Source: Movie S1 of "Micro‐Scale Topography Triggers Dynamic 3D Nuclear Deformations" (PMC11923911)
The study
The authors culture adherent cells, mainly human umbilical vein endothelial cells (HUVECs) and human myoblasts, on fibronectin-coated PDMS microgrooves that imitate the directional topography of the basement membrane, and study the shape, position and mechanics of the nuclei.

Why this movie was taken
It belongs to the live-imaging part of the study, in which individual nuclei are followed over time; a companion movie shows myoblasts. Here live HUVECs, with no drug treatment mentioned, are on grooves 5 µm wide, 5 µm apart and 5 µm deep, running vertically in the image. Blue is Hoechst, which stains DNA and so shows the nuclei only; cell bodies and the grooves themselves are not visible. Single panel, a narrow vertical crop, seen from above, so depth within the grooves is not shown directly. One frame every 15 min, 16 frames, printed clock (h:min) from 00:00 to 03:45. Scale bar 20 µm.

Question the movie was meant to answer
Do the shape, orientation and position of HUVEC nuclei on microgrooves change over time, and if so, how?

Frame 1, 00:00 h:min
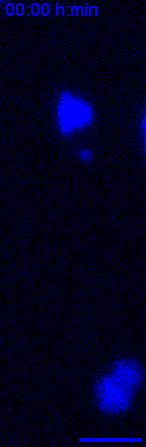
Endothelial nuclei here sit in cells adhering to fibronectin through integrins, on ridges and grooves about half as wide as a typical spread HUVEC nucleus. In other adherent cells, actin cables and microtubules transmit forces to the nucleus through the LINC complex in its envelope, while lamin A/C and chromatin resist deformation. A nucleus may therefore rest across ridges, sag into a groove or be squeezed along it, and the movie asks whether it switches between such states as its cell moves. Hoechst reports only DNA, so the cytoskeleton and cell borders must be inferred.

At the start, neither complete nucleus is a smooth ellipse aligned with the grooves. The upper one is compact, about 11 by 14 µm, with one straight flank parallel to the groove axis and a blunt point on the opposite side; a ridge wall probably constrains that flank. The lower nucleus is larger, oblique and two-lobed with unequal brightness, which fits one nucleus draped over a ridge at two depths, but also two overlapping nuclei. Both are wider than one groove, so neither is wholly confined in one. A faint DNA body roughly 4 µm across lies near the upper nucleus, possibly a micronucleus or a fragment from a dead cell. A third nucleus is cut off at the edge.

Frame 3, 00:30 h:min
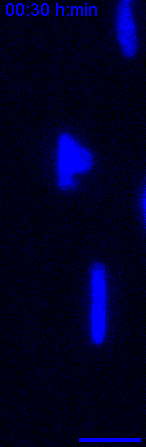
The lower endothelial nucleus converts from a broad, oblique body into a rod lined up with the grooves. It narrows from about 15 to 11 to 6 µm and lengthens from 18 to 21 to 26 µm, ending at about one groove's width. Its projected area shrinks only in the second 15 min, as it becomes a rod, so it has probably sunk into a groove and thickened in depth. Its Hoechst signal brightened earlier, by 00:15, while it was still broad; focus or chromatin compaction could explain that, so brightness alone does not report entry. It also advances about 13 µm per 15 min along the grooves, so migration and reshaping are coupled; actomyosin pulling through LINC probably drives both. A single body emerges, making two overlapping nuclei unlikely.

The upper nucleus travels 15 µm the opposite way, excluding stage drift, and lengthens to 19 µm. Its straight flank keeps to one line while a dimmer lobe still bulges sideways, suggesting only partial entry into a groove. It reaches the small DNA body's path, and that body is no longer separately visible, perhaps just overlapped. Another narrow nucleus enters from above.

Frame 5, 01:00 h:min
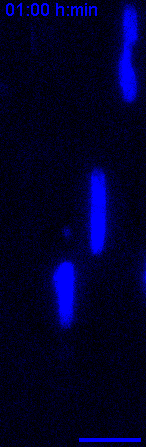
The upper endothelial nucleus now completes most of the conversion its neighbour made earlier. Its sideways lobe retreats toward the rear and is gone by 01:00, leaving a body about 21 by 7 µm whose leading part is one groove wide, with only a slight bulge at the back on the other flank. Leading-end-first narrowing suggests that the nucleus is drawn into the groove from the front. Its speed rises from about 16 to 27 µm per 15 min, perhaps because less of it catches on the ridge.

The rod-shaped nucleus keeps its width and moves about 15 µm per 15 min, so confinement does not stall migration. The two pass in opposite directions on tracks about 10 µm apart, one groove period, supporting adjacent grooves.

The nucleus from above lies one period further over, about 31 µm long with a 3 µm waist: probably one nucleus constricted at a ridge edge, though two in line remain possible. A small DNA body reappears behind the fast nucleus; whether it is the earlier one is unclear.

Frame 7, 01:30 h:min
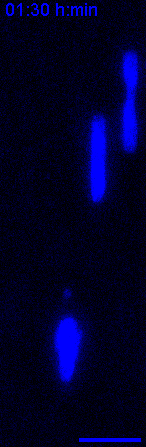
Groove confinement turns out to be partly reversible. The fast endothelial nucleus bulges again at its rear, now over both flanks, widening from about 7 to 8.5 µm while its leading tip stays one groove wide and its length stays near 21 µm. Its rear has probably risen out of the groove onto both ridges, though local swelling or flattening cannot be excluded from above. It also slows, to 12 and then 6 µm per 15 min. Ridge friction may contribute, but the fully confined rod slows too, to 10 and then 7.5 µm per 15 min, so width alone does not set speed.

The small DNA body trails the fast nucleus by 8–10 µm and slows with it, which favours a micronucleus or fragment carried by the same cell over stationary debris.

The constricted nucleus straightens, its staggered lobes lining up within one groove width. Its waist travels with it, arguing against a fixed obstacle; cytoskeletal squeezing, a locally weak lamina or two linked nuclei remain possible.

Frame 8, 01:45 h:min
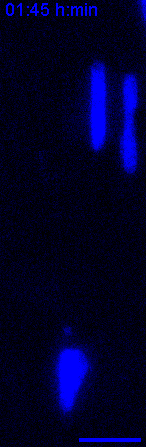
The fast endothelial nucleus shifts its bulge onto a single ridge. One flank straightens along the presumed groove wall, while the other spreads about 5 µm sideways, roughly one ridge width, bringing the maximum width to nearly 10 µm. The dimmer outer margin suggests a thin flap of nucleus lying on the ridge top. Its leading tip still tapers into the groove and its length stays near 21 µm, so probably only the rear has escaped. Uneven cytoskeletal pulling or compression could cause this one-sided spread.

The nucleus also speeds up, from 6 to about 10 µm per 15 min, while widening, which weakens my ridge-friction explanation for its slowing. The rod-shaped nucleus rebounds too, from 7.5 to about 17 µm, with unchanged width, so speed fluctuates independently of confinement.

The small DNA body advances about 12 µm and closes to 5–6 µm behind the nucleus, strengthening the case that one cell carries both. The constricted nucleus passes the rod oppositely, its waist still travelling with it.

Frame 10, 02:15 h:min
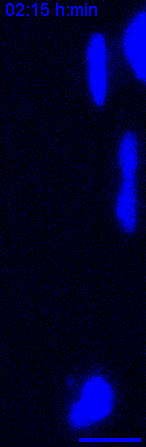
The fast endothelial nucleus is now largely leaving its groove. Its extent along the groove shortens from about 21 to 17 µm and across it grows from about 11 to 15 µm as it turns oblique. The crossing is uneven: the flap first broadens, then by 02:15 most of the nucleus shifts about 6 µm sideways while progress along the groove drops to about 4 µm per 15 min. Its bulk lies nearly one groove period over, in line with the rod's track, while a narrower extension points back toward the old groove. The rear flap was therefore probably the start of a ridge crossing, perhaps led by new adhesions and off-axis actomyosin pulling. The small DNA body keeps to the old track, now beside the nucleus.

The rod advances 11 µm, then nearly stalls, shortening from 28 to 24 µm and widening to 6 µm. Relaxed stretching or a partial rise could explain this; defocus alone would not shorten it. A nucleus that looks broad, although the field cuts it off, travels in nearby, suggesting that nuclear travel does not require confinement. By 02:15 it lies only about 4–6 µm from the rod, so the two cells may already touch. The constricted nucleus's waist fades, then deepens again as it travels, suggesting changing squeeze or tension.

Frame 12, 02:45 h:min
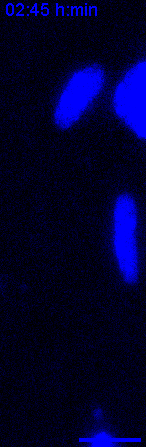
The rod-shaped endothelial nucleus, long the most confined, stops its advance and then leaves its groove. By 02:30 it lies about 6 µm back, still narrow and aligned, although every nucleus shifts that way, so stage drift may explain part of this retreat; by 02:45 it tilts roughly 35° and widens from 6 to about 8.5 µm. The end that trailed until 02:15 lies about one groove period over while the other stays near the old track, so the nucleus probably bridges the intervening ridge. This crossing resembles the fast nucleus's, with the former rear moving first, unless the retreat was a true reversal that made this end the front. The broad nucleus came alongside, to within 1–3 µm at 02:30, so cell contact could have repolarised the rod's cell and its actomyosin pull, though nuclei alone cannot show contact.

The fast nucleus completes its crossing by 02:30, realigning on the new track before being cut off. The small DNA body jumps about 9 µm sideways to follow it, moving from one groove line to the next: strong evidence that one cell carries both.

The constricted nucleus loses its waist, shortening from 33 to 30 µm as it widens to 7 µm. One deformable nucleus is now likelier than two linked ones.

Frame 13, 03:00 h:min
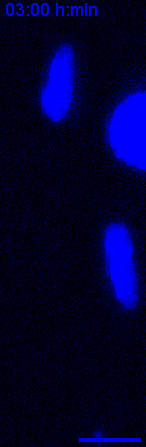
The rod-shaped nucleus finishes its crossing and realigns: its dimmer upper end, last near the old track, swings about 8–10 µm sideways, close to one groove period, while the end that crossed first moves only about 3 µm. Tilt falls from about 35° to 10°, and length recovers to 25 µm. Its narrow upper end has probably entered the new groove, while the lower part stays 8–9 µm wide and bulges onto the next ridge.

The nucleus also drifts about 3 µm in its original direction while its neighbours move the other way, so stage drift cannot explain this step and any reversal was brief. That supports a rear-first crossing like the fast nucleus's. The broad nucleus moves past by about 10 µm, and the gap between them widens to about 12 µm, compatible with a transient encounter having prompted the detour.

The formerly constricted nucleus advances 9 µm, shortens to about 28 µm, and tilts as its trailing end shifts sideways, perhaps beginning to escape. The small DNA body still follows the departed nucleus.

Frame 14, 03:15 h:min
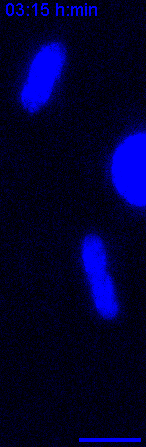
Two endothelial nuclei now move across the grooves. The formerly constricted nucleus confirms the suspected escape: both ends shift sideways, by about 8 µm at the trailing end and 7 µm at the leading end, while its advance along the groove slows from 9 to 3–4 µm. It stays about 28 µm long and 7 µm wide but forms two offset lobes with a mid-length kink, probably bending over a ridge edge. A nucleus can therefore cross while staying slender, without the broadening seen in the fast one.

The rod-shaped nucleus had not settled in its new groove as I suggested. It tilts again to about 20–25°, its lower, trailing end swinging 7 µm sideways and its upper end 3 µm, so a second, rear-first crossing is probably starting.

The broad nucleus moves 12 µm along the grooves without this sideways shift, excluding stage drift. It nears the kinked nucleus, compatible with contact steering that cell away, but the rod keeps turning as the broad nucleus recedes, so contact cannot be the whole explanation.

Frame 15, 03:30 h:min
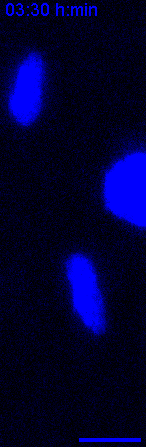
The rod-shaped endothelial nucleus now largely completes its second ridge crossing, again rear-first. Its upper end catches up by about 7 µm sideways while the lower end, which swung first, moves only 2–3 µm. Tilt falls from about 24° to 10°, and each end has shifted roughly one groove period since 03:00. The nucleus stays 9–10 µm wide, so it has realigned without regaining its early confinement.

The kinked nucleus moves 4–5 µm sideways and about 5 µm along the grooves. Its two lobes merge as its middle broadens from 7 to 8–9 µm. Its centre now lies roughly midway between the tracks used earlier by the rod and the fast nucleus, so it has passed beyond the rod's old groove and probably sits across the next ridge. The bright core lies over that presumed ridge, so brightness does not simply mark the part inside a groove. Slender crossing was thus only temporary.

The broad nucleus advances 6–7 µm and gains a flattened, groove-parallel flank, perhaps where its edge meets a ridge. All three nuclei share a small shift, so drift may contribute to displacement, including the rod's apparent 4 µm retreat, but not to turning or reshaping.

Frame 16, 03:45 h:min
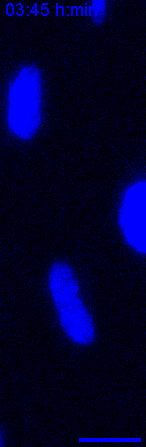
The formerly constricted endothelial nucleus keeps crossing grooves, its whole body moving about 5 µm sideways but only 3–4 µm along them. Its centre now lies in line with the fast nucleus's first groove, about two groove periods from its own starting track, so it has traversed the groove array without settling into the groove between. It stays oblique, about 28 by 8–9 µm, while its bright core breaks up into dimmer, uneven signal and a notch returns on its trailing flank. It is probably draped over groove and ridge at different depths, the notch marking a bend at an edge, though defocus could also dim it. The broad nucleus's visible edge moves about 5 µm sideways the opposite way, so drift cannot explain this crossing; the two cells may be separating.

The rod-shaped nucleus straightens, both flanks now groove-parallel, but remains 10–11 µm wide, roughly one groove plus one ridge: alignment does not require confinement. It slips back another 4 µm, although a shared shift may contribute.

A new nucleus enters from above on the rod's former track, with a tip about one groove wide. Across the movie, confinement is thus a transient state that nuclei enter, leave and exchange between grooves, probably as cytoskeletal forces fluctuate.

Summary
Endothelial nuclei are deformable cargo: in adherent cells, actomyosin and microtubules move and squeeze them through LINC, while lamin A/C and chromatin resist (PMC12867410). On these grooves, the nuclei repeatedly gained and lost confinement as they travelled. At 00:00, both complete nuclei were wider than one groove. By 00:30, the lower one had become a rod about 6 by 26 µm; by 01:00, the upper one had narrowed from its front. They passed in opposite directions, so stage drift cannot explain their travel; HUVEC monolayers on equal grooves also form antiparallel streams (PMC9120158). From 01:30, the fast nucleus widened at its rear, then crossed one groove period by 02:30. The rod stalled, then tilted and crossed twice between 02:30 and 03:30, ending aligned but 10–11 µm wide. A waisted nucleus lost its constriction by 02:45, then moved obliquely across two groove periods by 03:45. These crossings came with slowed travel along the grooves. A broad, partly visible nucleus moved without obvious confinement. Fluctuating cytoskeletal forces probably drive these switches, but only DNA was imaged.

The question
Yes: shape, orientation and in-plane position all change, within 15–30 min, and the movie answers this part clearly. Nuclei elongate and align (00:00–01:00), widen again (01:30–02:15), and tilt while shifting between tracks about 10 µm apart (02:15–03:45). Change is reversible and differs between nuclei, rather than progressing toward one final shape. Vertical position is answered only partly: widths near 5–6 µm on tracks one period apart suggest entry into grooves, while broad outlines suggest resting on ridges, but depth and groove walls were not seen. Brightness does not settle it: the signal is often saturated, the waisted nucleus was dimmest while narrow, and the broad one was brightest. With few nuclei, 15-min sampling and no flat control, the movie cannot give frequencies, causes or the grooves' specific contribution.

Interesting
First, ridge crossing often began at the nuclear rear: in the fast nucleus (01:45–02:15), the waisted one (02:45–03:15) and the rod (02:30–03:30). Trailing actomyosin or a turning cell might lift the rear first. I am moderately confident of the sequence, less so for the rod's first crossing, when its direction wavered, and unsure of the cause. In the study's companion recordings, a myoblast nucleus and one membrane-labelled HUVEC nucleus also crossed rear-first, but another HUVEC nucleus did not, so this is no fixed rule. Confocal imaging of actin and groove walls, with myosin inhibition or LINC disruption, would test it.

Second, one nucleus carried a waist for about an hour and a half (00:45–02:15), then lost it by 02:45. The waist travelled with it, arguing against a fixed obstacle; a locally weak lamina or a moving perinuclear actin ring could explain it. One nucleus is likely, but its cause is uncertain. Live lamin and actin imaging would help.

Third, a small DNA body followed the fast nucleus, even jumping to the next groove line by 02:30. One cell probably carries both, perhaps as a micronucleus, although an engulfed fragment remains possible. Membrane and lamin markers would distinguish them; comparing micronucleus frequency with flat substrates would test any link to confinement.

